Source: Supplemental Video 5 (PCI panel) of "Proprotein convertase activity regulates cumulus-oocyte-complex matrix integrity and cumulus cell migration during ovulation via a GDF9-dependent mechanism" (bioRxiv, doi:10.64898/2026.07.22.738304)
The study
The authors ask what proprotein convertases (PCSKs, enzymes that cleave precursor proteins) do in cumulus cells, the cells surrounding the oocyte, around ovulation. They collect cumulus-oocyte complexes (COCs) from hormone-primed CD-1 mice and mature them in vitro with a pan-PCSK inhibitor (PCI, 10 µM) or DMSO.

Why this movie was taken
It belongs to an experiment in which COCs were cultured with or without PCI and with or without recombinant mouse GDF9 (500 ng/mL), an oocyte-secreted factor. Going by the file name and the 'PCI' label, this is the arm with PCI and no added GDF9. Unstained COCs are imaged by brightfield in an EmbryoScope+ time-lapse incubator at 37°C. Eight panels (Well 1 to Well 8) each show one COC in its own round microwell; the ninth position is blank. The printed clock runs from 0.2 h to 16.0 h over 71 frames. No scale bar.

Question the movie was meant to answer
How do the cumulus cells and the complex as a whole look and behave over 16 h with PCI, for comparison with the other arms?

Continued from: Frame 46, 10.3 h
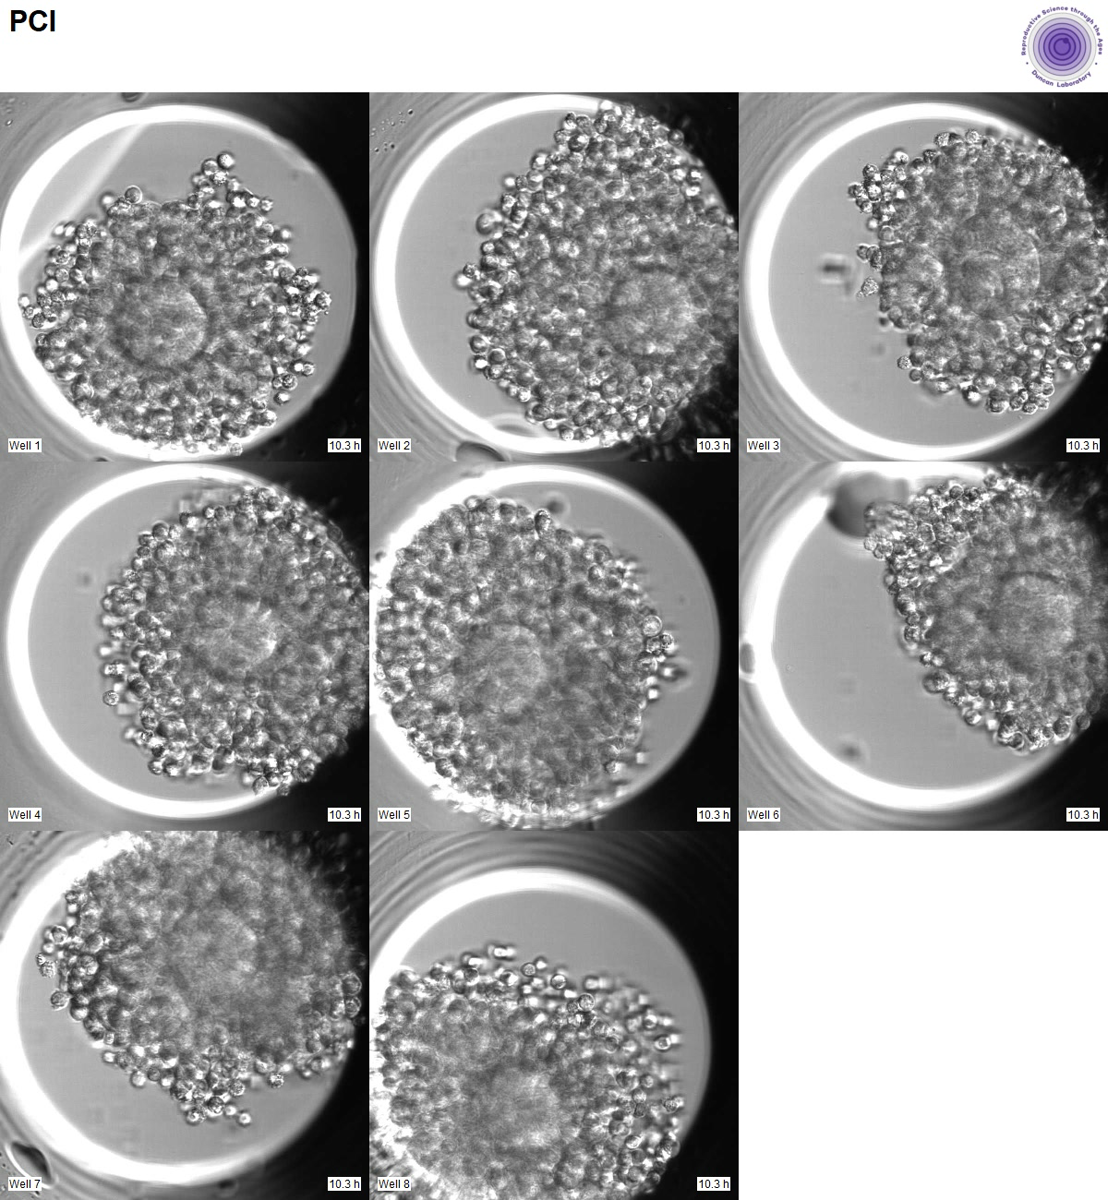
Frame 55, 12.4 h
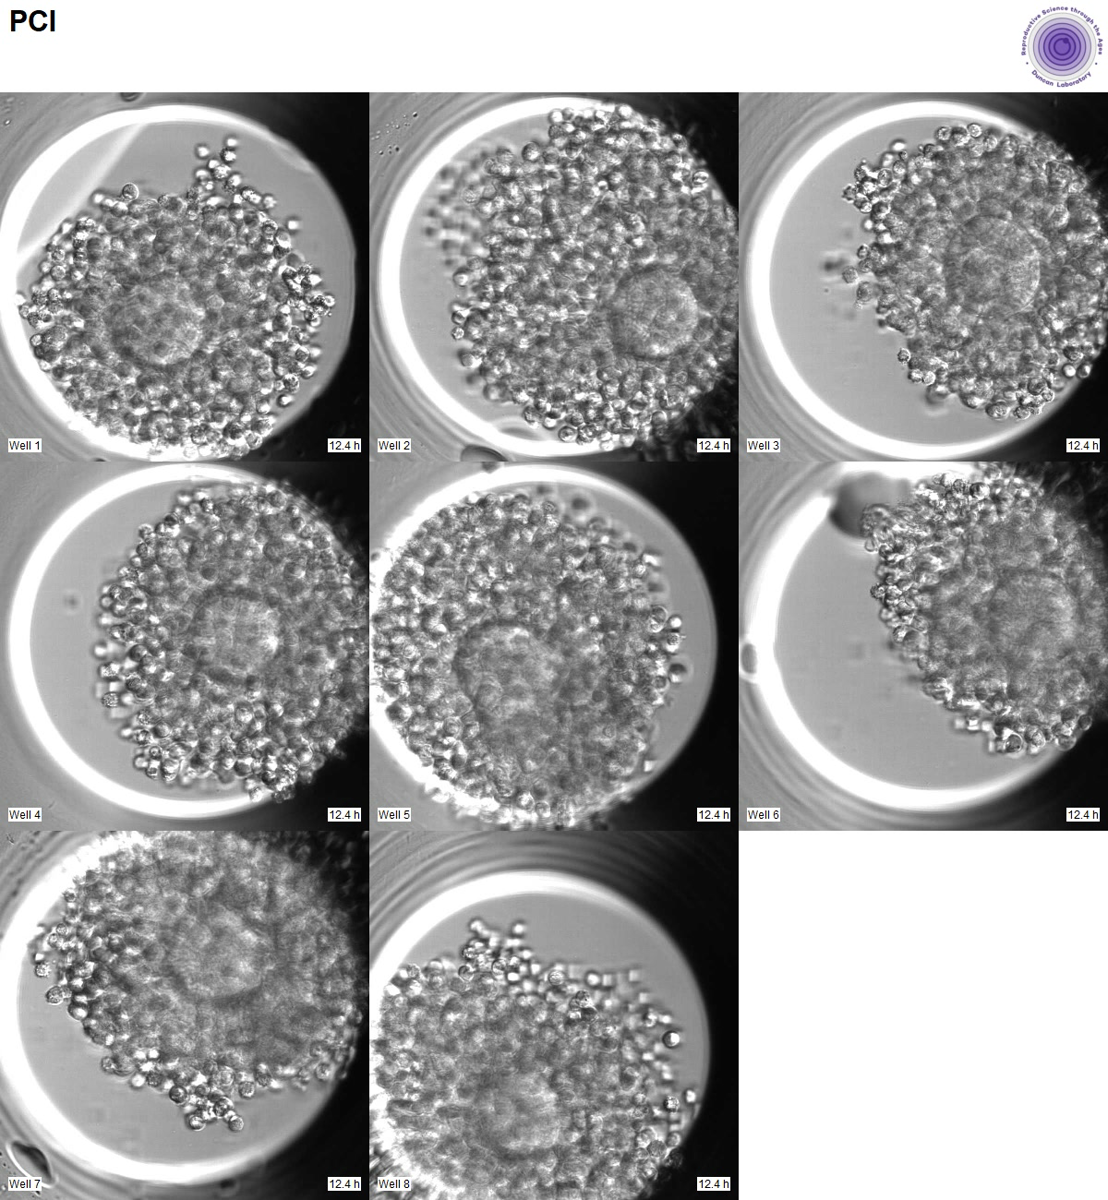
The cumulus cells keep loosening, and expansion is now local: small groups move outward while most margins barely advance. In well 2, cells along one flank begin spreading by about 11.9 h, and by 12.4 h form a scattered, out-of-focus group beyond the earlier edge. In well 8, a cluster pushes out as a separate knob by about 11.7 h. The outermost cells of wells 1 and 7 also sit farther apart, whereas well 4 and much of well 6 change little.

Such groups could be carried by swelling hyaluronan that anchors neighbours together, but poorly retained cells slumping down would look similar. Uneven spreading could reflect patchy matrix, though linking that to PCI needs the DMSO arm.

The oocytes of wells 2 to 5 have clearer boundaries, probably because overlying cumulus has shifted or thinned, with focus contributing. No germinal vesicle or polar body is identifiable, so meiotic stage remains open.

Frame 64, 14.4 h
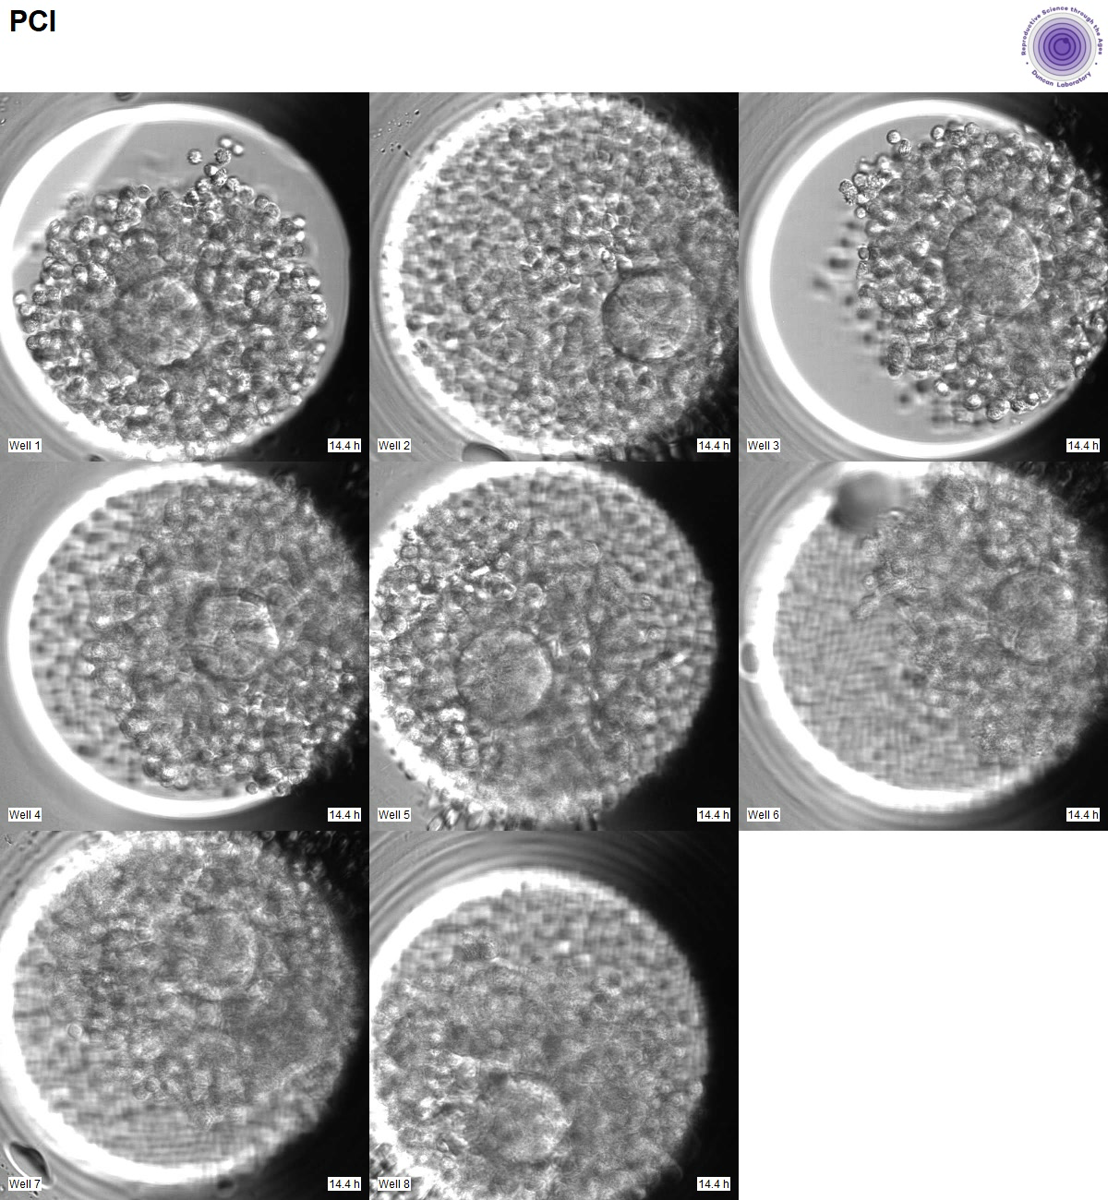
The complexes abruptly lose their compact form in six of eight wells: cumulus cells spread as a blurred layer, probably along the well floor, far faster than the earlier swelling. Well 2 is largely covered by about 13.0 h, well 5 by 13.3 h and wells 6, 7 and 8 by 13.7 h; well 4 begins about then and is nearly covered by 14.4 h. This stagger argues against a shared focus shift. In well 6 the layer crosses roughly 80-100 µm between 12.8 and 13.7 h (taking the well as about 250 µm wide, PMC10652338), near 1.5-2 µm/min, against about 0.09 µm/min for normal expansion (PMC9562117). Wells 1 and 3 stay cohesive, though well 3 sheds a small blurred fringe.

The DMSO complexes at this age do nothing similar: they have stopped growing, hold their outline and leave open floor uncovered. The complexes given PCI plus GDF9 also stay cohesive. The collapse therefore goes with PCI, and added GDF9 prevents it.

The matrix has probably lost the strength to hold cells above the floor, so they slump and scatter, which strengthens the slumping explanation for well 2's group at 12.4 h. Such speed makes crawling alone less likely, but it could contribute. Oocyte boundaries sharpen, especially in wells 2, 5 and 8, as the cells lying over them probably slide away; no polar body is identifiable.

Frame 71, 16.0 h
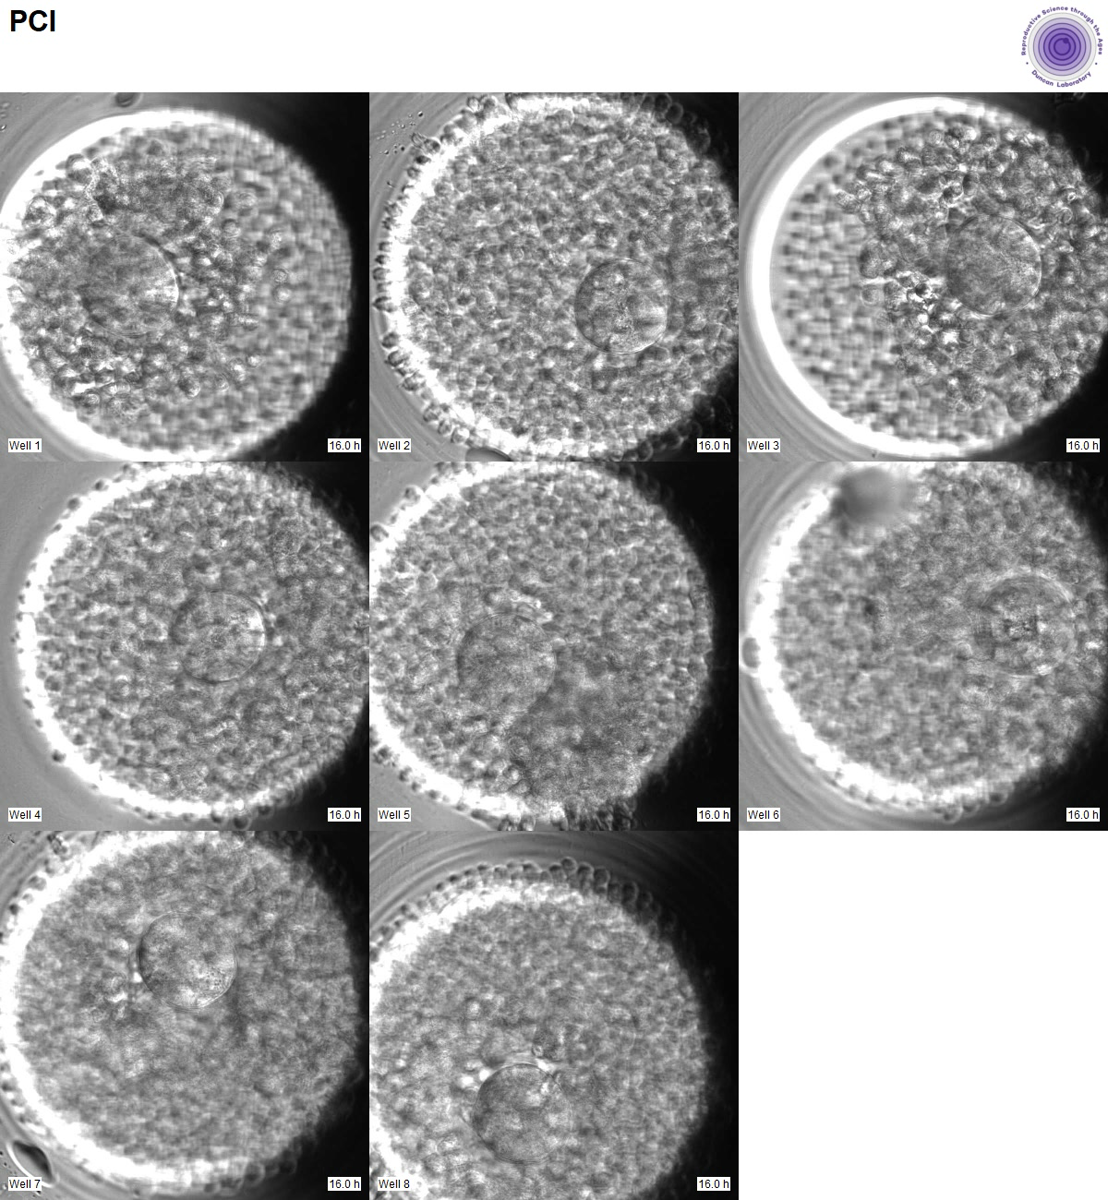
The last two cohesive complexes now spread too, so all eight end as broad sheets of cumulus cells. Well 1 holds its form until about 14.6 h, shows a blurred fringe by 14.9 h and covers nearly the whole well by 15.6 h; well 3 spreads more gradually, with compact tissue left beside its oocyte. Spreading therefore differs between complexes in timing more than in occurrence, and fits a late failure of matrix support shared by the whole arm.

The sister arms stay cohesive to the end. In DMSO and in PCI plus GDF9, rounded cells still sit apart, some still lying over the oocyte; here, in wells 2, 4, 7 and 8, cells pack into a sheet and the oocyte's face looks largely bare. Restoring GDF9 signal is thus enough to keep the complex together, although it does not show which PCSK substrate is normally responsible.

Cells also line up beyond the bright wall in wells 2, 4, 5 and 8, but complexes that merely touch the wall look similar, including cohesive ones in other arms, so this is no evidence of climbing. Well 1's oocyte shifts by about half its diameter, and those of wells 2 and 7 by about a quarter, consistent with being carried by moving cells or with weaker anchorage; the other five barely move. No polar body can be identified confidently.

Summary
Cumulus cells normally respond to ovulatory signals and oocyte GDF9 by secreting hyaluronan, which crosslinking proteins build into a swelling matrix. Here, with PCI, the complexes start compact at 0.2 h. A nucleolus-like body disappears from several oocytes by about 1 h, probably marking germinal vesicle breakdown. The cells round up by about 2 h, then separate first at the surface (4–6 h) and deeper by 8.3 h, while each complex enlarges gradually and stays cohesive. Growth slows after that, and the clearly outlined complexes cover about 1.7–2.0 times their starting area by 12.4 h. These steps probably combine falling cell contact with some retained matrix, neither of which brightfield shows directly.

A different behaviour follows. Starting in well 2 at about 12–13 h and ending with wells 1 and 3 after about 14.6 h, each complex gives way to broadly spread cells, usually within about an hour. By 16.0 h cells fill most of each well, and the oocytes of wells 1, 2 and 7 have shifted. Polar body extrusion cannot be read.

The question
With PCI, cumulus cells loosen and the complexes expand almost normally until about 12 h, then all eight collapse and spread (13–16 h). The sister arms show that the late step is the abnormal one. DMSO complexes reach about 1.9–2.4 times their starting area where cleanly outlined, slow after about 10 h and stay cohesive to 15.8 h. DMSO plus GDF9 complexes do the same. PCI plus GDF9 complexes vary in size but also hold together to 16.0 h. PCI therefore does not block expansion and slows it only mildly, if at all; it removes the late integrity of the matrix, and added GDF9 restores it. Wide spreading here means failed cohesion, not better expansion. Confinement by the wells, one focal plane and few complexes limit fine comparison of growth.

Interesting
1. *Abrupt, staggered collapse.* Loss of form usually takes about an hour after many hours of slow swelling, and most of 16 complexes in a separate PCI culture also spread from about 13 h. Cohesion may fail at a threshold as crosslinks run short or matrix is degraded. The event is clear and its cause uncertain. Staining hyaluronan, TNFAIP6, PTX3 and cell contacts just before and after onset, and comparing it with brief hyaluronidase treatment of DMSO complexes, would help.

2. *Rescue by GDF9.* Added GDF9 keeps PCI complexes cohesive. The simplest guess is that PCI limits active GDF9, but extra GDF9 could also compensate for another lost signal. Measuring precursor and mature GDF9 and SMAD2/3 activation in each arm, and timing the addition of GDF9, would separate these.

3. *Slumping or crawling.* Cells cross the floor at roughly 1.5–2 µm/min, which favours slumping of unsupported cells, with moderate confidence; loosened cells may also migrate. Cells seen beyond the wall do not settle this, because cohesive complexes touching it look similar. Z-stacks, single-cell tracking and actomyosin or integrin inhibition would.

4. *Possible loosening of the oocyte's anchorage.* Well 1's oocyte shifts by about half its diameter, and bright gaps lie beside the oocytes of wells 7 and 8 at 16.0 h. Innermost cells may have withdrawn their projections through the zona, or may simply carry the oocyte along. Confidence is low. Imaging labelled projections and testing dye transfer would help.

